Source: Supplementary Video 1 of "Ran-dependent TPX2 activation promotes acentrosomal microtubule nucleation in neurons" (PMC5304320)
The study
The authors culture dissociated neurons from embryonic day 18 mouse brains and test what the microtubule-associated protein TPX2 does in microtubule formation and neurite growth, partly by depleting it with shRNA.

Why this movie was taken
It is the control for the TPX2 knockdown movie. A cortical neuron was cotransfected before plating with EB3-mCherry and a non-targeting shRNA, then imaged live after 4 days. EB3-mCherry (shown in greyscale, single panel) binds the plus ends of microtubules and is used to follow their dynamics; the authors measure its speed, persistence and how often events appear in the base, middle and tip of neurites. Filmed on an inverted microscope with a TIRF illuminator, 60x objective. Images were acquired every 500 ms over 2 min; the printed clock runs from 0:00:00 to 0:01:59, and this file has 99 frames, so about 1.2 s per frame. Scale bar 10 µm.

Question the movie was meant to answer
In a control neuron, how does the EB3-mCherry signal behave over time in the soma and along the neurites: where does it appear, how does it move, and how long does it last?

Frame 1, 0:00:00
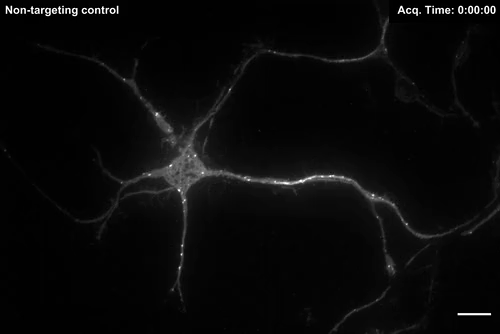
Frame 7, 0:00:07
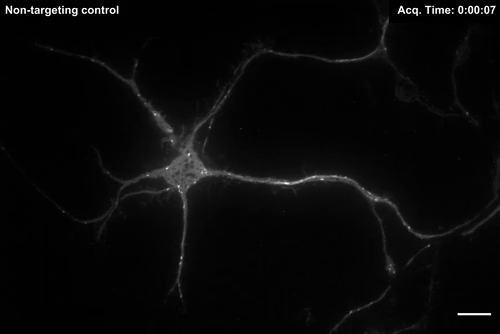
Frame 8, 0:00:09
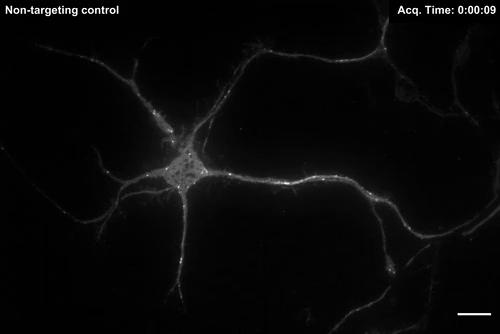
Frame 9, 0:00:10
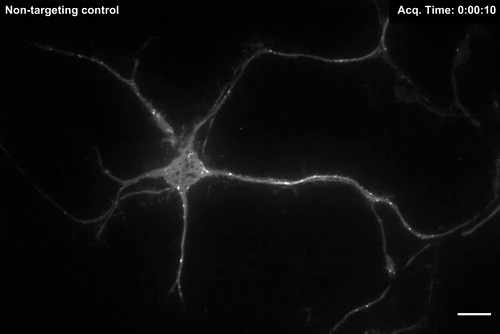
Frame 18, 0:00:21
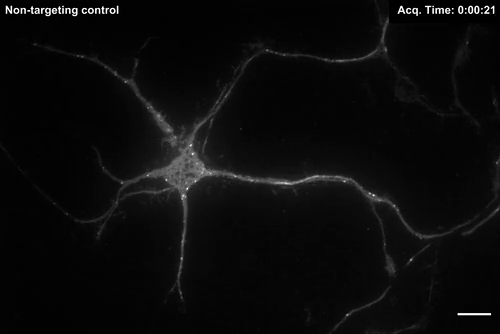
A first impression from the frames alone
One fixed point at the soma corner relights throughout the movie, then sends out growing ends. Seen: an EB3 spot sits at nearly the same place, within a few tenths of a micrometre by eye on the contact sheets, at frames 1, 29, 34, 51 and 64. It is then bright and stationary from about frame 71 to 82. A second spot joins it by frame 84, two outward-moving puncta leave between about 84 and 92, and the site drops to faint by frame 93. The earlier notes stressed the late bout; the contact sheets suggest the same position was used from the start. Known: EB3 comets on growing ends should move about 0.1-0.2 µm/s here, so 10 s or more without displacement is not ordinary growth in the image plane. Inference: a local nucleation or rescue site, growth against a barrier at the neurite entrance, successive ends arriving along one fixed track, or a stationary organelle holding acid-resistant mCherry with comets passing by. A repeated-start site at a neurite base bears directly on where TPX2 might act.

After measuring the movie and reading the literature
Fixed glowing dot where a nerve process starts
In one cultured mouse neuron, a faint dot at the mouth of the main process stays in place for the whole two minutes and brightens once for about 20 seconds before one or two growing microtubule ends move out from beside it, but similar fixed and brightening dots are found in the three other neurons, and the dot is not shown to start new microtubules.

Growing microtubule ends carry EB3 as moving dots. The first reader saw one dot at the soma corner, where the thick process begins, that seemed to relight repeatedly and release growing ends. What cannot be tested here comes first: there is no organelle or gamma-tubulin marker and no 500 ms data, so the cause is open; and the start count went against a special site.

The place is real, in one cell. A dot sits at pixel (202,172), and its position repeats within about 0.3 µm while the field drifts by at most 0.3 px. But it does not go dark and relight. Its contrast stays above background in every frame, and frames 25, 29, 34 and 51 show this constant faint signal. It is the most constant point in the soma, though three others come close.

What changes is one late bout. Between frames 70 and 71 contrast rises from 0.34 to 0.80; it stays high for about 20 s and returns to baseline as a second spot at (204,170) and an end moving at about 0.15 µm/s draw away. The bout crosses two codec refreshes; the display clips, so its height is a lower bound.

Does the point start microtubules? Of three outward episodes, one was there when the film began, one comes along the upper margin and passes 1.2 µm to the side, and one is the late bout. A faint spot also moves into the point from the soma. Of 47 tracked ends, 2 start there; the lower neurite's mouth has 5.

Fixed dots occur in 3 of 3 other movies; the one TPX2-depleted cell has two at neurite mouths for the whole film. Brightening is not special either: 20 of 54 fixed points in those movies pass the same test. Against my reading, fixed points have more nearby starts than the average position, though that comparison is biased, and 5 of 53 listed points show both a bout and two or more starts, unverified by eye.

I favour a fixed fluorescent structure with ends that stall, pass or occasionally start beside it (about 60%; inference). Full-length mCherry can survive in lysosomes. Stall and release is next; nucleation or rescue is possible.

The paper counts events from the soma edge outward and does not discuss fixed dots in the passages and figures read. Repeated comet emergence from somatic Golgi stacks is published in Drosophila. Full-rate data with Golgi, lysosome and gamma-tubulin markers would decide.

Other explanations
1. Growth stalled at, or vertically into, the entrance and then released (about 20%, as whole cause of the bout). For: about 20 s bright with almost no displacement, then ends move off; sudden onset fits an end entering the TIRF layer. Against: does not explain the dot in frames 7-60; no clear incoming track before 71.
2. Local nucleation or rescue site (about 12%). For: onset in place, one or two ends leave in 84-92, one leaves at frames 3-6; fixed points exceed the box average for nearby starts (with the biases stated). Against: one bout with an observed start; start count not exceptional (2 of 47); one episode bypasses. Persistence of mouth dots in the one TPX2-depleted cell argues against TPX2 being needed for the dots, not against nucleation. EB signal cannot separate nucleation from regrowth.
3. Codec or display artefact (under 5%). Against: the point survives every keyframe and drift is small. The flash at 64 and exact plateau heights may be affected.
4. Lysosomal or aggregated mCherry alone (under 10% as whole cause). For: full-length mCherry can be cut from a fusion and persists in lysosomes. Against: the bout dynamics.

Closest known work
Nearest, PMC7394546 (opened, passages): Drosophila sensory neurons; EB1-GFP comets emerge in sequence from the same somatic Golgi stack, biased toward the axon; the authors say repeated emergence is taken as a sign of nucleation but is not a perfect proxy because regrowth also makes comets. Same: soma, outward growth, repeated origin. Different: organelle marker, 163 comets from 59 stacks, cooling assay. Left as new here: only the place (mouth of a process in a mouse cortical neuron) and one 20 s bout, without a marker.
PMC4947180 (opened, passages): augmin and gamma-tubulin in mammalian neurons, EB3 comet density; no single fixed site in passages read.
PMC6839619 (opened, passages): TRIM46 promotes rescue in parallel bundles, proximal axon; no fixed EB3 spot in passages read.
PMC3931630 (opened, passages): mCherry persists in lysosomes and can be cut from fusions.
PMC11192530 (opened, passages): same lab and EB3 assay, HMMR and TPX2; no fixed sites in passages read.
PMC7067398 (abstract only): nucleation sites at dendrite branch points on endosomes.

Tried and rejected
- Relighting from dark: rejected, the dot is always present.
- Every end through the mouth starts at the point: rejected, the frame 32-62 end comes from the upper margin.
- The point is the main start site in the cell: rejected by start counts; the tracker is crude and merged the late bout, and box choice was mine.
- Bouts are peculiar to this point: rejected, 20 of 54 fixed points in other movies pass the same test. The test cannot detect bouts at the brightest dots, which are near saturation.
- My earlier statement that no other movie showed a fixed dot that brightens with several starts: withdrawn after a check (5 of 53 listed points pass, unverified by eye).
- Stage drift or codec freeze as cause of fixity: rejected.
- My first pixel look was at the wrong mouth (second panel of); the site was then set at (202,172) from a check.
- Searches for stationary EB3 puncta or bouton start sites gave no closer paper; this does not prove absence.

